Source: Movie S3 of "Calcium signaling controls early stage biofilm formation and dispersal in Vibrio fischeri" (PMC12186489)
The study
The authors adapt a static time-lapse microscopy assay to follow V. fischeri on glass, and use strains, mutants and changes in the medium to test what influences biofilm formation and dispersal.

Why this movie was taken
It tests the protease LapG, known from earlier work to cleave the large surface adhesin LapV. Left panel, labelled ES114: wild-type squid isolate. Right panel, labelled ΔlapG: the same strain lacking lapG. Images are label-free differential interference contrast (40x air objective), with no fluorescent marker. Highly diluted bacteria were given 1 h to attach to borosilicate glass, washed, and covered with tTBS medium containing 10 mM calcium chloride at 25°C. Imaging began 45 min after the medium change, one frame every 5 min for 10 h. No clock or scale bar is visible in the frames shown; the matching still images are 46 µm wide, probably the width of each panel here, but this is not stated for the movie.

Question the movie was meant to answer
Does loss of LapG change how bacteria behave on the glass over time, including whether, when and how completely any biofilm forms or disperses, compared with wild type?

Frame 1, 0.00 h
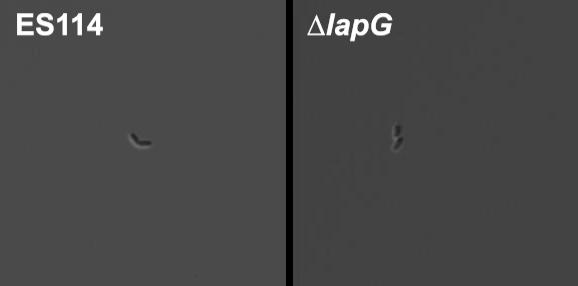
Each panel starts with a tiny founding group of Vibrio fischeri attached to glass, so any biofilm that appears could grow largely from these founders, with possible recruitment from the medium. In wild type, a doublet bent at its middle is probably a cell finishing division, or two daughters still touching end to end. In ΔlapG, two short rods meet at their poles, probably just divided. Both pairs stayed through attachment and washing, so at this stage the mutant shows no obvious attachment difference, though one pair per strain cannot measure efficiency. Neither strain has formed a cluster, and matrix would be hard to see in label-free DIC anyway.

The adhesin LapV is thought to sit at the cell surface and help hold cells to glass and perhaps to each other. In the related Pseudomonas system, the calcium-dependent periplasmic protease LapG clips the adhesin's anchor and releases it, while LapD restrains LapG when cyclic-di-GMP is high. A fall in that messenger therefore frees cells to leave. Calcium, supplied here at 10 mM, is also known to promote biofilm formation in V. fischeri.

The experiment asks whether cells unable to clip LapV build a different biofilm, or fail to leave it when wild type does.

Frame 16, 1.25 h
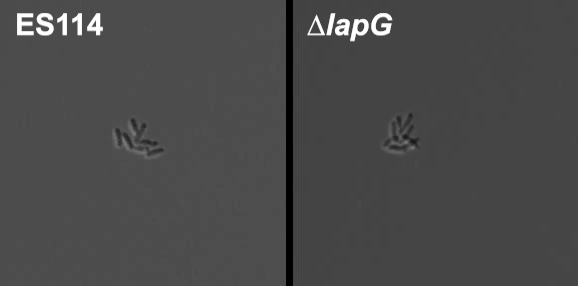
Both founding pairs are growing into microcolonies by division, with the daughters staying put. In wild type the bent doublet proves to be two daughters: each rod lengthens and constricts by about 0.4 h, giving four cells, and a second round brings the group to about eight by 1.25 h. ΔlapG keeps nearly the same pace, so one doubling takes roughly 35–40 min and losing LapG has no obvious growth cost. These numbers fit division alone, with no sign of recruits or departures.

After dividing, sisters pivot and slip alongside each other, so the chains fold into clusters. Growth pushing against cells held to glass or to one another probably drives this. The mutant cluster looks slightly tighter, with rods crossing at one edge, but a single colony cannot tie that to LapV.

Wild type still has LapG yet keeps its daughters, so the protease is probably restrained for now, or other adhesins suffice.

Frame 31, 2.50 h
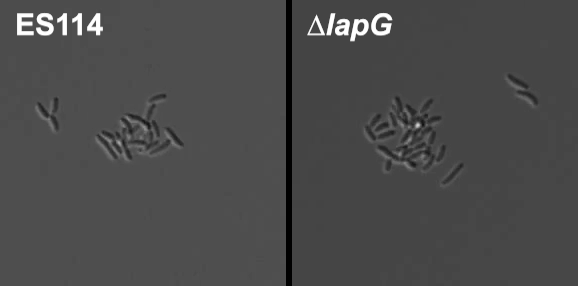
Both microcolonies keep growing by division, but they now start to differ in how many daughters they hold. The ΔlapG cluster rises from about eight cells to nearly thirty, close to two doublings. The wild-type cluster reaches only about sixteen to eighteen, with looser gaps and rods reaching outward. Wild type may be losing some daughters to the medium, as active LapG clipping LapV would allow, but slower division or miscounting of overlapping cells could also explain it, and no departure is caught directly.

New cells also settle away from the clusters, near wild type by 1.67 h and near ΔlapG by 1.83 h. Each then divides in place, reaching three and two cells. They probably swam in, so growth is no longer purely from the founders, and both strains can still recruit.

In the mutant's crowded centre, rods overlap and a bright spot develops, probably a cell tipped upright or pushed above its neighbours, hinting at a start of growth off the glass.

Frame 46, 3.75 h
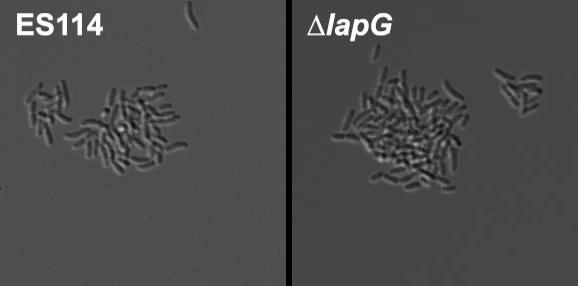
Both strains are still building biofilm by dividing on the glass, and neither is dispersing as a group. The wild-type cluster grows from about seventeen cells to forty-five or fifty, and ΔlapG from nearly thirty to perhaps ninety. Their satellites reach about twelve and eight cells, so growth rates remain similar and the mutant's advantage is largely carried over from earlier.

Some cells at the margins do not stay. Wild type's outermost rod is gone by 2.67 h, but beside the ΔlapG cluster a long rod gives way to one short cell, and a later pair becomes one by 3.17 h. Isolated cells also come and go near both strains. Weakly held cells can therefore probably leave without LapG, although small moves between frames could hide some.

The mutant's bright spot at 2.50 h was short-lived, so it was weak evidence for upward growth. By 3.75 h, rods overlap throughout its core, a stronger sign that crowded, retained daughters are stacking. Wild type stays looser and mostly one layer deep.

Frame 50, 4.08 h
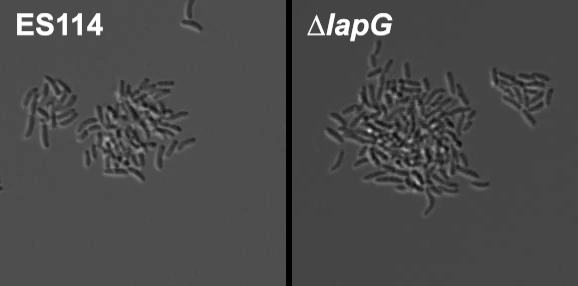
Both strains are still growing on the glass, and wild type is now crowding too, so stacking is no longer clearly specific to ΔlapG. Within one 5 min step, the arm of wild-type rods reaching toward its satellite disappears, while cells in the main cluster overlap more. That is too fast for growth. The rods were probably drawn or pivoted inward, perhaps by cell-to-cell adhesion, but some could have left. The cluster's continued growth, to very roughly sixty cells, argues against mass dispersal.

Division is clear at the margins: the isolated wild-type rod splits and its daughters pivot to a sharp angle, and a rod at the cluster's outer edge divides by 4.00 h.

ΔlapG spreads outward as its rim rods fan out, and its satellite reaches about twelve cells. New outlying rods persist, either displaced daughters or recruits. Inside, some rods briefly look end-on and then lie flat again, suggesting that crowded cells tip under growth pressure before any stable vertical order forms.

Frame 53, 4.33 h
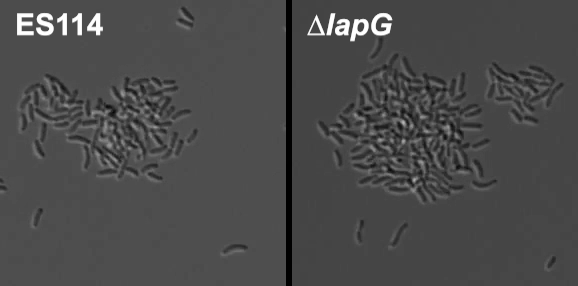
Wild type is consolidating rather than dispersing: its two microcolonies are joining. The gap that opened by 4.08 h narrows as satellite and main-cluster rods lengthen and swing toward each other, and by 4.33 h several rods bridge it nearly end to end. Division supplies some of this spread, with a long rod below the satellite becoming two cells by 4.25 h. The earlier loss of the arm was therefore local rearrangement or shedding, not the start of dispersal.

ΔlapG also expands and packs its rim more closely, while a rod at its satellite's edge becomes two.

Single cells now appear more often on bare glass in both strains, probably because more swimmers are in the medium, whether shed nearby or grown elsewhere. Some stay only briefly: one wild-type cell is gone by the next frame. A ΔlapG newcomer looks like two short cells at 4.25 h but only one at 4.33 h, so a daughter may have left, again suggesting that weakly attached cells can detach without LapG.

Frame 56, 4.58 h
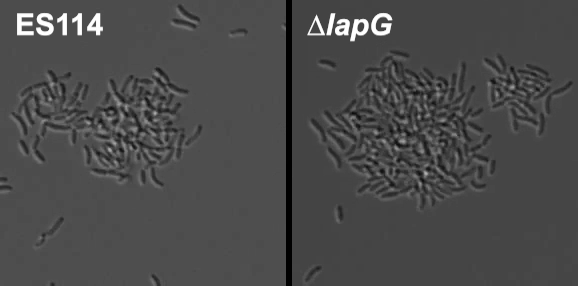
Losing LapG does not lock every daughter to the glass. At the ΔlapG cluster's margin, a long curved rod divides by 4.42 h; one daughter shows as a compact dark spot, probably a cell tipped on end and held by one pole, and is gone by 4.50 h while its sister stays. This strengthens the case for LapG-independent detachment, perhaps because a newborn cell holds the surface weakly or swims off. Isolated cells also turn over in both strains: several present at 4.33 h are gone five minutes later and newcomers appear elsewhere, as expected for reversible attachment.

Cells inside the clusters mostly stay. Each main cluster adds about a tenth to the glass it covers between 4.33 and 4.58 h, so for its size wild type spreads as fast as ΔlapG and gives no sign of losing more daughters. Both satellites expand faster than the main clusters, perhaps because they are less crowded. ΔlapG packs more overlapping rods into its core, and its satellite is crowding too; wild type keeps its bridge while its satellite rods splay apart. There is still no mass dispersal.

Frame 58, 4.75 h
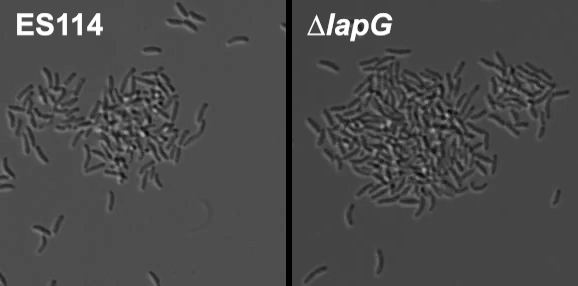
Both strains are still building, and isolated colonists now show that single cells can hold the glass long enough to found new microcolonies. In wild type, the pair beyond the clusters divides almost in step, giving four rods by 4.67 h, and the daughters pivot into a cross. The smaller group below the satellite goes from two to three. Several wild-type newcomers and one ΔlapG newcomer, all present by 4.67 h, remain at 4.75 h, so recruits are not all as transient as earlier ones.

ΔlapG keeps pushing outward: a long rim rod becomes two by 4.75 h, and main-cluster and satellite rods nearly close the gap between them, as wild type's did earlier. Inside, bright spots shift and long rods become easier to see, probably from crowded cells tipping and lying flat, though focus may contribute.

In these ten minutes wild type's main cluster gains only about 4% in area, against about 7% for ΔlapG's and more in both satellites. Crowded daughters can be stacked without spreading, so a difference this small is no evidence that LapG is releasing cells. Wild type's bridge persists, and dispersal is not yet evident.

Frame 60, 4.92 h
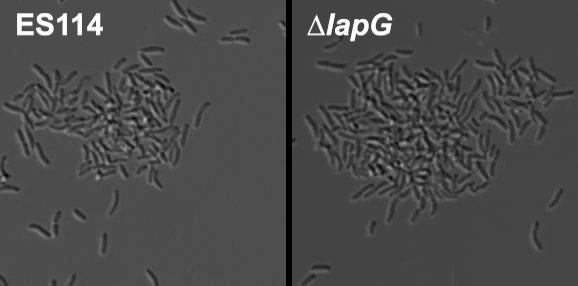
Both strains keep building biofilm, while the single cells around them come and go with or without LapG. Two isolated ΔlapG rods, each long enough to be near division, vanish from the glass by 4.83 h, and two others appear elsewhere by 4.92 h. This is the clearest sign yet that cells can leave without LapG, probably because contact is still reversible. Another ΔlapG colonist stays and divides into an end-to-end pair.

In wild type, the three-cell group below the satellite loses one rod by 4.83 h, then returns to three as a remaining rod divides. The lone rod at the far side divides too, with a newcomer apparently beside it. Wild type's bridge fills in, so its colonies are still consolidating.

In the ΔlapG core, long pale rods lie across their neighbours at 4.83 h and are rearranged five minutes later, suggesting upper-layer cells that remain mobile. The lane to its satellite stays narrow but not securely bridged.

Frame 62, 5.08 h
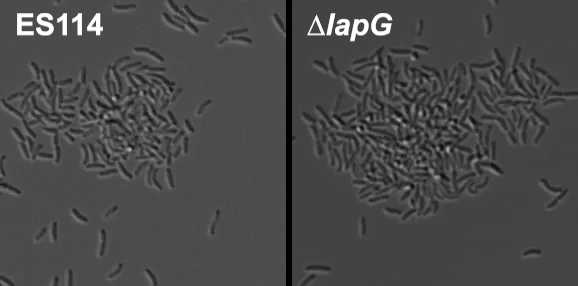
Both strains are still building, but the join between wild type's two colonies now looks weaker than I described: by 5.08 h several bridging rods have shifted and a narrow lane partly reopens. Their hold on one another is probably still loose. At the opposite margin, a long curved wild-type rod gives way to one about half its length, so a newborn daughter probably left. That is still piecemeal loss, not dispersal.

ΔlapG instead draws closer to its satellite, with rods now meeting across the upper part of the lane. Rods jutting from its lower rim swing or fold back against the cluster, while more end-on spots in the core suggest crowded cells tipping up.

Isolated ΔlapG cells still turn over: a long rod disappears and a newcomer lasts only one frame, though another stays. A nearby single becomes a bent pair too long for simple division, probably through recruitment. A lone cell below the cluster seems to tip on end at 5.00 h and lie flat again, so tipping need not lead to departure.

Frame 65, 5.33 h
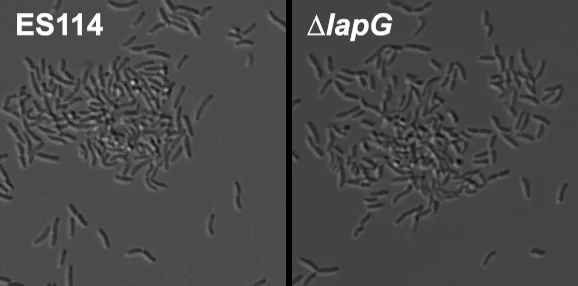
ΔlapG has begun to disperse, so LapG is not required for cells to leave a biofilm together. The mutant was still dense at 5.25 h. Within the next five minutes its main cluster and satellite thin at once, opening bare glass through the upper cluster and around the satellite, while a crowded core and scattered rods remain. The glass it covers falls by about a fifth; the loss of cells is probably larger, because stacked layers thin too. That is far too fast for the earlier turnover. The nearby Y-shaped group and several isolated cells stay put, arguing against the whole surface being swept by a disturbance.

Simultaneous loss from both colonies suggests a shared cue, perhaps low oxygen or nutrient depletion, with motility or another release route freeing cells. A density signal is less likely to be one of the known autoinducers: in another movie of this study, a strain lacking all three also lets go abruptly, at about 5.3 h.

Wild type keeps growing: its lane refills and its two colonies merge, so the weakened join was temporary. Its smaller biofilm may simply not have reached the trigger yet.

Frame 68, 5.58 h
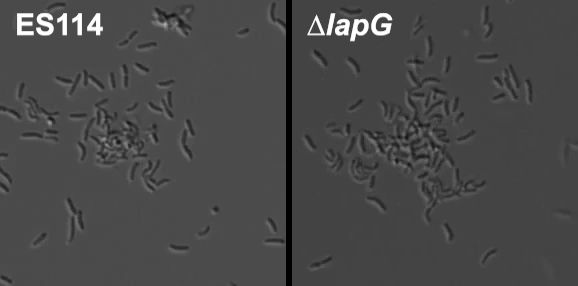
Wild type is now dispersing too, at much the same pace as ΔlapG. Its merged biofilm is dense at 5.33 h, opens throughout by 5.42 h and by 5.58 h is reduced to a small tangled core with scattered rods, covering about half the glass it did at its peak. Onset follows the mutant's by only about five minutes, so my suggestion that wild type's biofilm was too small for the trigger looks weak. Similar timing in both strains fits a cue that builds with growth, such as falling oxygen.

ΔlapG goes on thinning: its satellite shrinks to a few rods and the Y-shaped group leaves, while a larger core persists. Fifteen minutes after each strain's own peak, ΔlapG still covers about 46% of its peak area and wild type about 51%. The mutant's larger core therefore mainly reflects the larger biofilm it started from, and neither the start nor the pace of release visibly depends on LapG here. One field per strain could hide a modest effect.

Wild type's upper group bunches into a raised clump by 5.50 h, perhaps cells peeling off glass while clinging together. Some remaining rods still constrict or divide, so growth continues.

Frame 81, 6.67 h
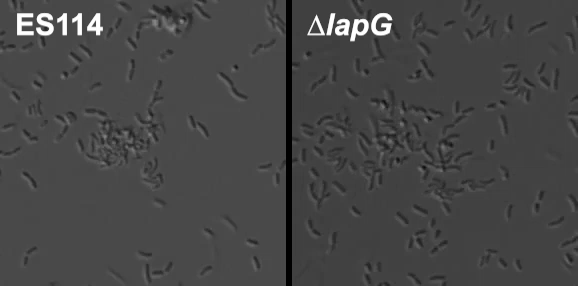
Rapid mass release has given way to slow exchange: cells still divide, but departures, slower growth or both offset most of the gain. At the early pace of 35–40 min per doubling, 65 min would more than triple each remnant. Instead, wild type loses more peripheral rods by 5.75 h, then its tangled core persists without growing, so some cells stay held even with LapG present. Its raised clump remains and is a rosette of many more rods by 6.42 h, through division or recruitment, while the small group beside the core dwindles by 6.67 h.

The ΔlapG core is still compact at 5.92 h but loosens into smaller groups by 6.50 h, so it is not a lasting core that LapV visibly holds. A long chain at its edge breaks up into rods, showing that division continues. The mutant still covers roughly one and a half times as much glass as wild type, but that was already the ratio before dispersal, so it gives no sign that fewer of its cells were released.

Isolated cells turn over in both strains and become more numerous, especially in ΔlapG, where many are short, perhaps from division outpacing elongation as nutrients or oxygen fall. No dense biofilm has re-formed.

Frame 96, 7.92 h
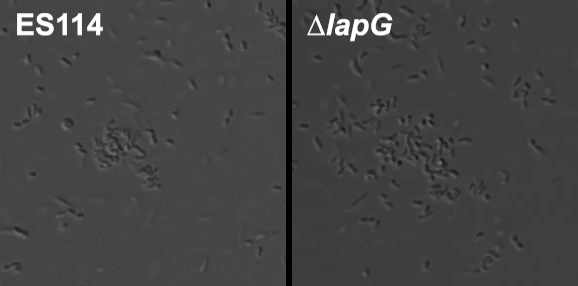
Both strains are still losing cells from the glass, but their clustered remnants hold on better than the single cells. Scattered rods remain common to about 7.1 h, then thin out clearly by 7.67 h. Wild type's tangled core shrinks by about a third yet persists, and the small group beside it now holds its size. ΔlapG splits into looser knots and still covers more glass, but each strain keeps a similar share, a little under a third, of its peak area. The mutant's larger remnant is therefore explained by its larger biofilm without invoking less LapV clipping.

Wild type's raised clump is still present at 7.75 h and gone five minutes later. It was probably released whole, as an aggregate whose cells held each other better than the glass, although it lay at the field's margin and may have slid out of view.

Rods in both strains become shorter, isolated ones by about a fifth to a quarter, suggesting that they divide with little elongation as growth slows, probably on nearing stationary phase. Some cells depart from this pattern: a wild-type cell near the core stays round from about 6.83 h, perhaps with a damaged wall, and a long ΔlapG filament at 7.33 h is gone by 7.50 h, probably a passing visitor.

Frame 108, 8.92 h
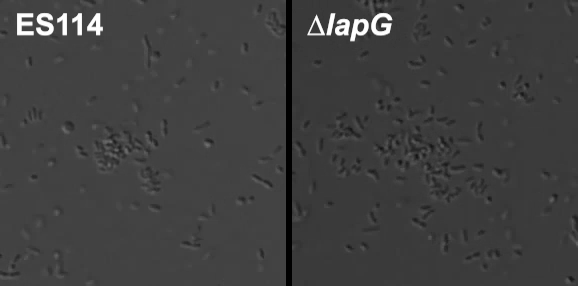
Both strains have settled into a low plateau: clustered remnants hold the glass while single cells exchange around them, so the net loss I described up to 7.92 h has largely stopped. Wild type's tangled core and the small group beside it barely change in size. ΔlapG keeps its broken but larger set of knots in nearly the same places.

These holders also seem to have almost stopped growing. A row of about four wild-type rods, and a group of about six or seven beside the ΔlapG core, stay similar for an hour, time enough for more than one early doubling. Slow growth near stationary phase explains this more simply than departures matching births.

Arrivals continue: a curved ΔlapG rod, steady to 8.58 h, is a small clump by 8.75 h, probably through recruitment. Long wild-type chains also settle by about 8.1 h, with different fates: one has left by 8.50 h, while another long pair and some chained cells at the margin are still attached at 8.92 h. Firmly held cells thus persist even with LapG, perhaps through other adhesins or unclipped LapV, and neither strain rebuilds.

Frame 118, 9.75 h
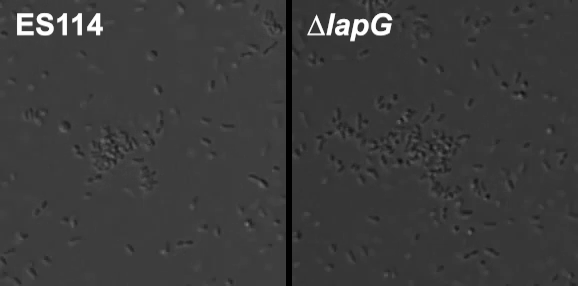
Both strains stay on the low plateau: firmly held clusters persist while loosely attached cells exchange around them. Wild type's core and its smaller neighbour barely change, and the round cell beside them remains. ΔlapG keeps more cells, and by 9.58 h the upper part of its core looks more compact, with less open glass toward the neighbouring knots by 9.75 h. Rods shifting together or a few recruits probably explain this better than renewed growth, because two angled rods below the core hardly lengthen from about 9.17 h on, as expected near stationary phase.

Recruitment is modest: wild type's row of four becomes a small clump by 9.75 h, and a second rod beside a persistent long one has left by then. A long wild-type filament or chain appears only at 9.50 h. Single cells on or just above the glass become unsteadily more numerous in both strains, probably swimmers touching down, without joining into new biofilm.

Overall, this pair of fields suggests that LapG is not needed to trigger dispersal, and it gives no clear sign that LapG makes release more complete: ΔlapG covers more glass, but each strain keeps about three-tenths of its peak area. One field per strain could still miss a small effect.

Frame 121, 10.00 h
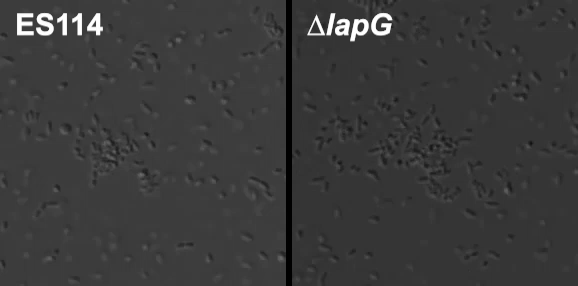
Both strains end on the same plateau: the held clusters stay while loosely attached cells are replaced around them, with no biofilm rebuilding. Wild type's core, its smaller neighbour and the round cell all remain. A new group of about six wild-type cells appears on bare glass above the core between 9.92 and 10.00 h. Division cannot do that in five minutes, so an aggregate probably settled, or several swimmers landed together. The small clump that grew from wild type's row of four is again a short row by 10.00 h, so that recruitment was temporary.

At the ΔlapG core's margin, rods present at 9.83 h are gone five minutes later, while a tight group nearby stays. The upper core opens slightly again, so its earlier compaction was not regrowth.

The mutant's clusters are still the larger, but as a share of each strain's peak area the remnants match, so the difference needs no explanation beyond the larger biofilm ΔlapG had built. Both strains dispersed at nearly the same time and to a similar extent, so LapG-independent release must exist and probably accounts for most of what left.

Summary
Vibrio fischeri builds these biofilms mainly by dividing on glass and retaining daughters, while single cells land and leave around them. Known biology suggests LapV helps hold cells until LapG clips it (PMC12369385); neither protein is visible here. Each strain starts from a pair at 0 h and reaches about eight cells by 1.25 h, doubling roughly every 35–40 min. ΔlapG pulls ahead by 2.50 h. By 4.08–4.92 h, rods crowd and overlap in both strains, satellites expand toward the main clusters, and isolated cells attach, divide or leave.

ΔlapG is dense at 5.25 h and thins abruptly by 5.33 h; wild type follows by 5.42 h. Fifteen minutes after its own peak, each strain covers about half of its peak area, and both bottom out near two-fifths by about 6 h. By 6.67 h, remnants sit among scattered cells. Rods then shorten, growth appears to slow, and from about 8 h both strains hold a low plateau to 10 h, near three-tenths of peak, without rebuilding.

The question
The movie answers this largely in the negative. Losing LapG does not prevent attachment, biofilm formation or dispersal, and release begins within about five minutes in the two strains (5.25–5.42 h). ΔlapG's onset falls within the 4.75–5.33 h seen for wild type in this and four other movies of the study. LapG-independent release must therefore exist. ΔlapG builds a larger biofilm and keeps more clustered cells, but the pace of thinning and the share left behind match wild type's, so this pair does not show that LapG makes release faster or more complete. A strain lacking LapV also aggregates and disperses at about 5 h in another movie, so LapV and its clipping may matter little in this static assay, although they shape biofilms under other conditions. With one ΔlapG field, a modest effect could be missed.

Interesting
Both strains release almost together despite different colony sizes. This could reflect a cue shared through the medium, such as falling oxygen or nutrients. The known autoinducers are not needed, since a strain lacking all three also disperses abruptly in another movie. The timing is clear, the cue a guess. Flow, controlled oxygen, conditioned medium or different starting densities could separate these.

Wild-type cells bunch into a raised clump at 5.50 h, which grows into a rosette, is still present at 7.75 h and is gone by 7.83 h. Cells may cling to one another more strongly than to glass and leave as an aggregate. I am moderately sure, as it lay at the field's margin and could have slid out of view. Three-dimensional imaging with matrix stains and matrix mutants would test it.

Rods look shorter in both strains at 10.00 h than at 4.92 h, with most of the shortening between about 6.5 and 7.8 h, probably because division outlasts elongation as nutrients run low, though long cells might leave selectively. I am fairly confident of the shortening, less so of its cause, as focus also weakens. Tracking membrane-labelled lineages and adding fresh medium would distinguish these.

